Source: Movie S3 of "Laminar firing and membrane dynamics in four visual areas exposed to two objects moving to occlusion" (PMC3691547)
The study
The authors image voltage-sensitive dye in the exposed left visual cortex of anaesthetised, paralysed adult ferrets and record multiunit firing, while two white bars move toward each other along the vertical midline of the visual field, overlap and move apart.

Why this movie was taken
It maps the rate of change over time of the dye signal, which reflects population membrane potential in the upper cortical layers, in the two-bar condition (averaged over three animals). Yellow to red: significant increase (net excitation); light to dark blue: significant decrease (less excitation or net inhibition); grey: not significant. Scale -5 to 5, times 10^-6. The hexagon is the photodiode array; magenta lines are aligned borders between areas 17, 18, 19 and 21. The small circle on the 17/18 border probably marks the centre of the visual field (not stated for this movie). Lateral is probably left and posterior up, as in a related figure. Printed t is in ms from stimulus onset; on screen the bars touch at 392, fully overlap at 412 and begin separating after about 432 ms.

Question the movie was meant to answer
Where and when does the dye signal rise or fall significantly across the four areas as the bars approach, overlap and separate?

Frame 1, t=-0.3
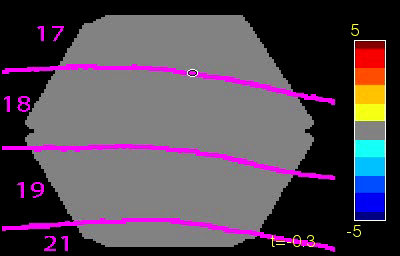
The neurons in this patch of ferret visual cortex show no consistent change in membrane potential as the bars appear: the whole array, across areas 17, 18, 19 and 21, is below significance at t = -0.3 ms. That is expected, because retinal and thalamic relay normally delays cortical responses by tens of milliseconds. The neurons are not necessarily silent or at rest. Ongoing activity not locked to the stimulus tends to average out, and a steady potential has no rate of change.

The dye sits in neuronal membranes, so each point pools synaptic and spiking events from many cells, mostly dendrites in the upper layers. Thalamic input reaches these layers largely through layer 4; horizontal axons spread it within an area, while feedforward and feedback axons link the areas. From other ferret mapping work, the vertical midline of the visual field is represented along the 17/18 border and again near the 19/21 border. The two bars should therefore first drive separate sites along these borders, which then converge toward the marked point, probably the centre of the visual field.

The experiment asks whether excitation simply tracks each bar, or whether the areas interact, spreading excitation ahead of the bars or reducing it as they meet, overlap and separate.

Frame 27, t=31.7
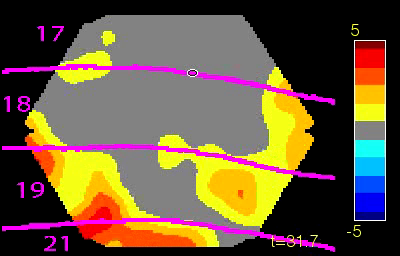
Neurons begin to depolarise in patches within about 8 ms of bar onset, first at the probably medial margin of area 18, then by 11 to 13 ms around the 18/19 border on both sides and in specks of area 21. By 31.7 ms net excitation is rising across much of areas 19 and 21, fastest at the probably lateral part of the 19/21 border. A second, weaker focus grows in area 19 on the other side, leaving a quiet strip between them, which might be the two bars' separate inputs.

The 17/18 border joins late and weakly, at its two ends only. Around the marked point the rise is not significant, so excitation has not yet reached the probable representation of the field centre.

This order weakens my expectation that the 17/18 border would lead. Eight milliseconds is too early for retinal input, and much of the onset hugs the array edge. Temporal smoothing is a likely contributor: later work from the same group filters this signal with a 40 ms Gaussian before taking its rate (PMC5360108). Residual pulse movement or ongoing activity could add to the earliest patches. Nowhere does potential fall significantly.

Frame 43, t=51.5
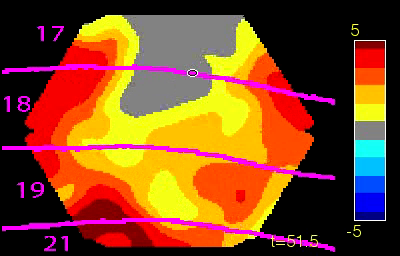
Neurons at both ends of the 17/18 border now depolarise strongly, as expected if thalamic input from the two bars is arriving at separate sites flanking the marked point. The probably lateral site accelerates most, climbing from weak to near the top of the scale mainly between about 38 and 48 ms, a plausible latency for retinal drive. The other site strengthens more gradually.

The fastest depolarisation is still at the lateral 19/21 border, which reaches the top of the scale by about 42 ms. In area 19 the quiet strip closes from both sides, shrinking to an island by 45 ms and gone by 51.5 ms, while net excitation also extends from the 18/19 border into area 18. Horizontal and inter-area axons could carry this spread, but a broad, simultaneous rise crossing significance at different times would look similar.

Neurons at the marked point and in the adjoining middle of area 17 show no significant change, so excitation surrounds the probable field centre without yet filling it. No decrease appears.

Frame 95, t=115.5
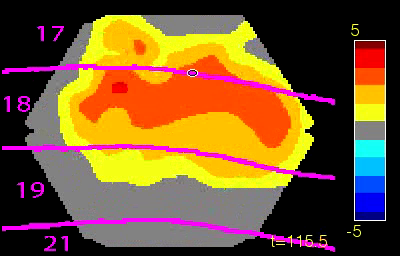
Neurons at the probable field centre now depolarise almost 340 ms before the bars meet there. The marked point crosses significance at about 54 ms, and by about 75 ms a strong rise bridges the two 17/18 sites. Each site holds the top of the scale from about 60 to 100 ms while its peak extends and shifts toward the other. Horizontal axons, helped by feedback, probably carry this excitation inward, since the bars have moved little. Broad thalamic divergence or a later onset at the centre could look similar.

Areas 19 and 21, which rose first, also peak and stop rising first: their average rate is highest at about 68 to 75 ms, against 86 to 88 ms in areas 17 and 18. Lateral area 19 begins to lose significance by 86 ms, the 19/21 border by about 95 ms, and all of area 21 by 104.5 ms. Areas 17 and 18 slow later, from their lateral edge inward, leaving the fastest rise in a band mostly in area 18.

This loss means the potential has levelled off, not fallen. Excitation and recruited inhibition may be balancing, but no significant decrease appears.

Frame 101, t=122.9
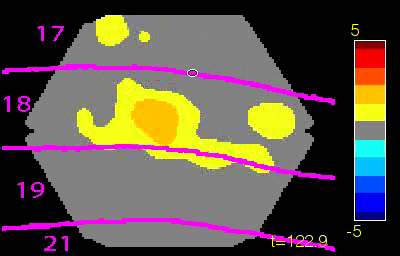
Neurons in areas 17 and 18 are now reaching the plateau of their onset response: within about 7 ms the net depolarisation that filled much of both areas shrinks to a few islands. A moderately fast rise persists until about 118 ms. The rise then fades inward from the margins and also from within, where a weak spot in area 18 drops below significance by 120.5 ms and then separates the probably medial site from the main core. The probable field centre levels off by about 122 ms, and most of area 17 by 122.9 ms. Mid area 18 and a strip along the 18/19 border are the last substantial parts still rising.

So the areas stop in the order 19 and 21, then 17, then 18. Near-synchronous slowing over such a wide region suggests shared causes, probably recruited inhibition, synaptic depression and a fading thalamic onset volley, although the significance cutoff makes it look more abrupt. No decrease appears, so the cells probably remain depolarised.

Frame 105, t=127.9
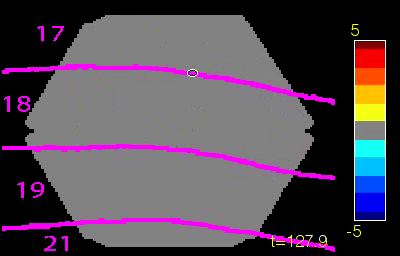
The onset depolarisation has now levelled off in all four areas: by 126.6 ms no neuronal population shows a significant rise, and the array is still quiet at 127.9 ms. Mid area 18 slows first, dropping to the weakest significant rate by 124.2 ms, while the strip along the 18/19 border breaks into islands. Area 17 and that border are below significance by 125.4 ms, leaving only a remnant in area 18 against the 18/19 border and the probably medial spot, which then stop together. This supports the earlier order, with area 18 last.

The late core lies between the two 17/18 sites and away from that border, so late horizontal or feedback input may have prolonged its rise. Inhibition has probably caught up with excitation, but the final loss within a few milliseconds partly reflects the cutoff. With no decrease yet, the cells probably stay depolarised. The bars are still about 265 ms from touching, so their meeting did not cause this plateau.

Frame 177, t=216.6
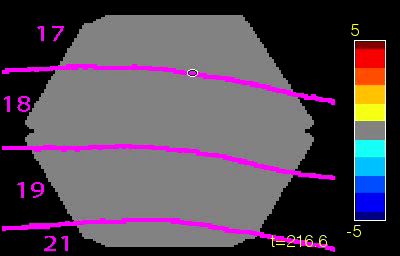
Neurons across the four areas hold close to a plateau for almost 90 ms while the bars keep approaching: no population shows a significant rise from 127.9 to 216.6 ms. Excitation and recruited inhibition are probably near balance, and the study's companion dye recording in one animal stays high at the end of this period, which supports a depolarised plateau.

No moving front reaches significance here, but that does not mean the bars' inputs stand still. The companion map of relative signal strength shows a focus passing from areas 19 and 21 into areas 17 and 18 from about 120 ms, so small or slow shifts on top of the plateau are probably below this map's threshold.

The one exception is the movie's first significant decrease, a small, weak patch at the probably lateral edge of area 21 against the 19/21 border, lasting from about 161 to 196 ms. Area 21 was among the first to level off, so local excitation may be waning there first, through inhibition or adaptation. Its size and edge position make noise possible. The bars are still about 175 ms from touching, so their contact cannot explain it.

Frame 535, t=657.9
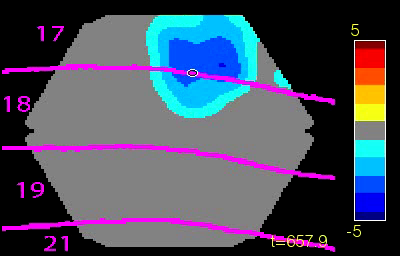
Neurons across all four areas lose depolarisation as the bars meet, overlap and part, the largest event of this interval. The map stays quiet until about 342 ms, when the potential starts to fall at the probably medial margin of area 18. The bars are still about 50 ms from touching, so one bar may simply be leaving those receptive fields on its way to the centre. At contact the fall enters areas 17 and 19, and from about 405 ms separate patches appear in area 17, in area 21 and at the lateral 17/18 site. Half of each area is falling by 411 to 419 ms, around full overlap, and nearly the whole array by about 446 ms. The fall is fastest near 462 ms, steepest along the central and medial 17/18 border, and is over by about 509 ms.

Such near-simultaneous spread, far beyond the field centre, suggests a shared collapse of recurrent excitation or widespread inhibition, which a rate cannot separate. Allowing for cortical delay, the trigger probably precedes full overlap; the group describes the balance turning to inhibition before occlusion (PMC5360108). Smoothing could make it look early. Single bars reaching the centre are also followed by net inhibition (PMC5360108), so overlap need not be the cause.

After a quiet gap, a weak rise occupies the medial margin of area 18 from about 548 to 630 ms, perhaps a departing bar's input, although it hugs the array edge. A smaller fall returns around the field centre, mostly in area 17, from about 561 to 609 ms. A third begins just medial to the marked point near 635 ms and by 657.9 ms includes that point, much of area 17 and part of area 18.

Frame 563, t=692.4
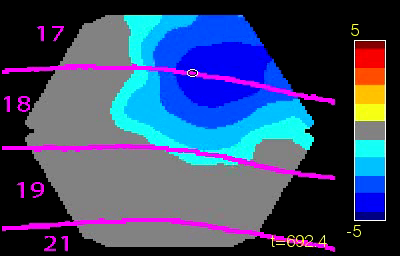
Neurons along the central and probably medial 17/18 border now lose depolarisation faster, and the loss recruits much of area 18. The falling region nearly reaches the 18/19 border by 664 ms and crosses just into area 19 by about 670 to 675 ms; later growth is slower, mainly sideways within area 18. The steepest fall stays in area 17, medial to the marked point, reaching the bottom of the scale in a small spot from about 674 to 689 ms. By 692.4 ms that extreme rate is gone, so the fall there is starting to slow, but the cells are not yet recovering.

In the companion recording from one animal, the field centre is still partly depolarised near 650 ms and back to baseline near 700 ms, so this is probably the decay of a lingering local response. Feedforward input and recurrent excitation are probably fading together. Spreading inhibition, or a shared decline crossing significance at different times, would look similar.

The probably lateral 17/18 site, area 21 and nearly all of area 19 show no significant fall now. They already lost potential in the array-wide fall around overlap, so they probably have little evoked depolarisation left to lose. The medial margin of area 18, which rose weakly after about 548 ms, starts falling by 676 ms and joins the main region by 686 ms. That fits a departing bar's input rising and then fading there, but the edge position keeps this a guess.

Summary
Neurons in these four areas pool thalamic, horizontal and inter-area input, and the dye map shows how fast their summed upper-layer potential changes. After bar onset, net excitation rose mainly in areas 19 and 21 (by 31.7 ms), then strongly at both ends of the 17/18 border (51.5 ms). Excitation reached the probable field centre at about 54 ms and strongly bridged the two sites by about 75 ms, probably through horizontal or feedback axons. The rise ended in areas 19 and 21 by about 104 ms, except near the 18/19 border, then in most of area 17, and last in area 18 (126.6 ms). The cells then probably stayed depolarised on a balanced plateau, apart from a small, weak fall in lateral area 21 (161 to 196 ms). A decrease began at the medial margin of area 18 at about 342 ms, spread through nearly the whole array around contact and overlap (about 400 to 446 ms), was fastest near 462 ms and ended by about 509 ms. Two later falls returned around the field centre: a weaker one at 561 to 609 ms, and a stronger one from about 635 ms that spread into area 18 and was still under way at the end.

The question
The movie answers it for significant rates of change. Excitation rises across all four areas after onset (8 to 126 ms), with areas 19 and 21 leading and the field centre filling late. During most of the approach almost nothing is significant, and no moving front appears. As the bars touch, overlap and begin to separate, all four areas fall almost together, steepest along the central and medial 17/18 border. During separation, decreases recur around the field centre, mainly in areas 17 and 18, and the only rise is a small patch at the medial edge of area 18 (548 to about 630 ms).

Two limits remain. A rate cannot separate withdrawn excitation from active inhibition. The onset and main fall also run roughly 25 to 40 ms ahead of one animal's dye signal in the companion movie, perhaps through smoothing or animal differences, so exact timing relative to contact is uncertain.

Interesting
First, areas 19 and 21 rise before the 17/18 border and level off earlier. Direct thalamic or pulvinar input could drive them, but the earliest patches begin near 8 ms at the array edge, so confidence is low. For stimuli at the field centre, the same group reports firing first at the 17/18 border and later at 19/21 (PMC5360108). Laminar recordings while silencing area 17, with blank and single-bar controls, would test it.

Second, the probable field centre depolarises from about 54 ms, long before the bars arrive. This could prime neurons ahead of the stimulus. I am confident that the rise precedes the bars, but not of its exact latency or cause. Stationary flashed bars would show whether motion matters; intracellular recording and local block of horizontal or feedback input would test the route.

Third, the fall around overlap is as broad as the onset but more synchronous: each area passes half coverage within about 8 ms, against about 32 ms for the rise. It reaches areas far from the field centre, so a shared network cause is likely. The group describes the balance turning to inhibition before occlusion, but single bars reaching the centre are also followed by net inhibition (PMC5360108). I am confident of the fall, not of its link to occlusion. The same map for single bars, and intracellular conductance measurements, would test it.

Fourth, the final fall stays around the field centre and medial 17/18 border. The lateral site and areas 19 and 21 had already fallen, so the centre probably held a lingering response. Per-animal maps of potential as well as rate would test this.

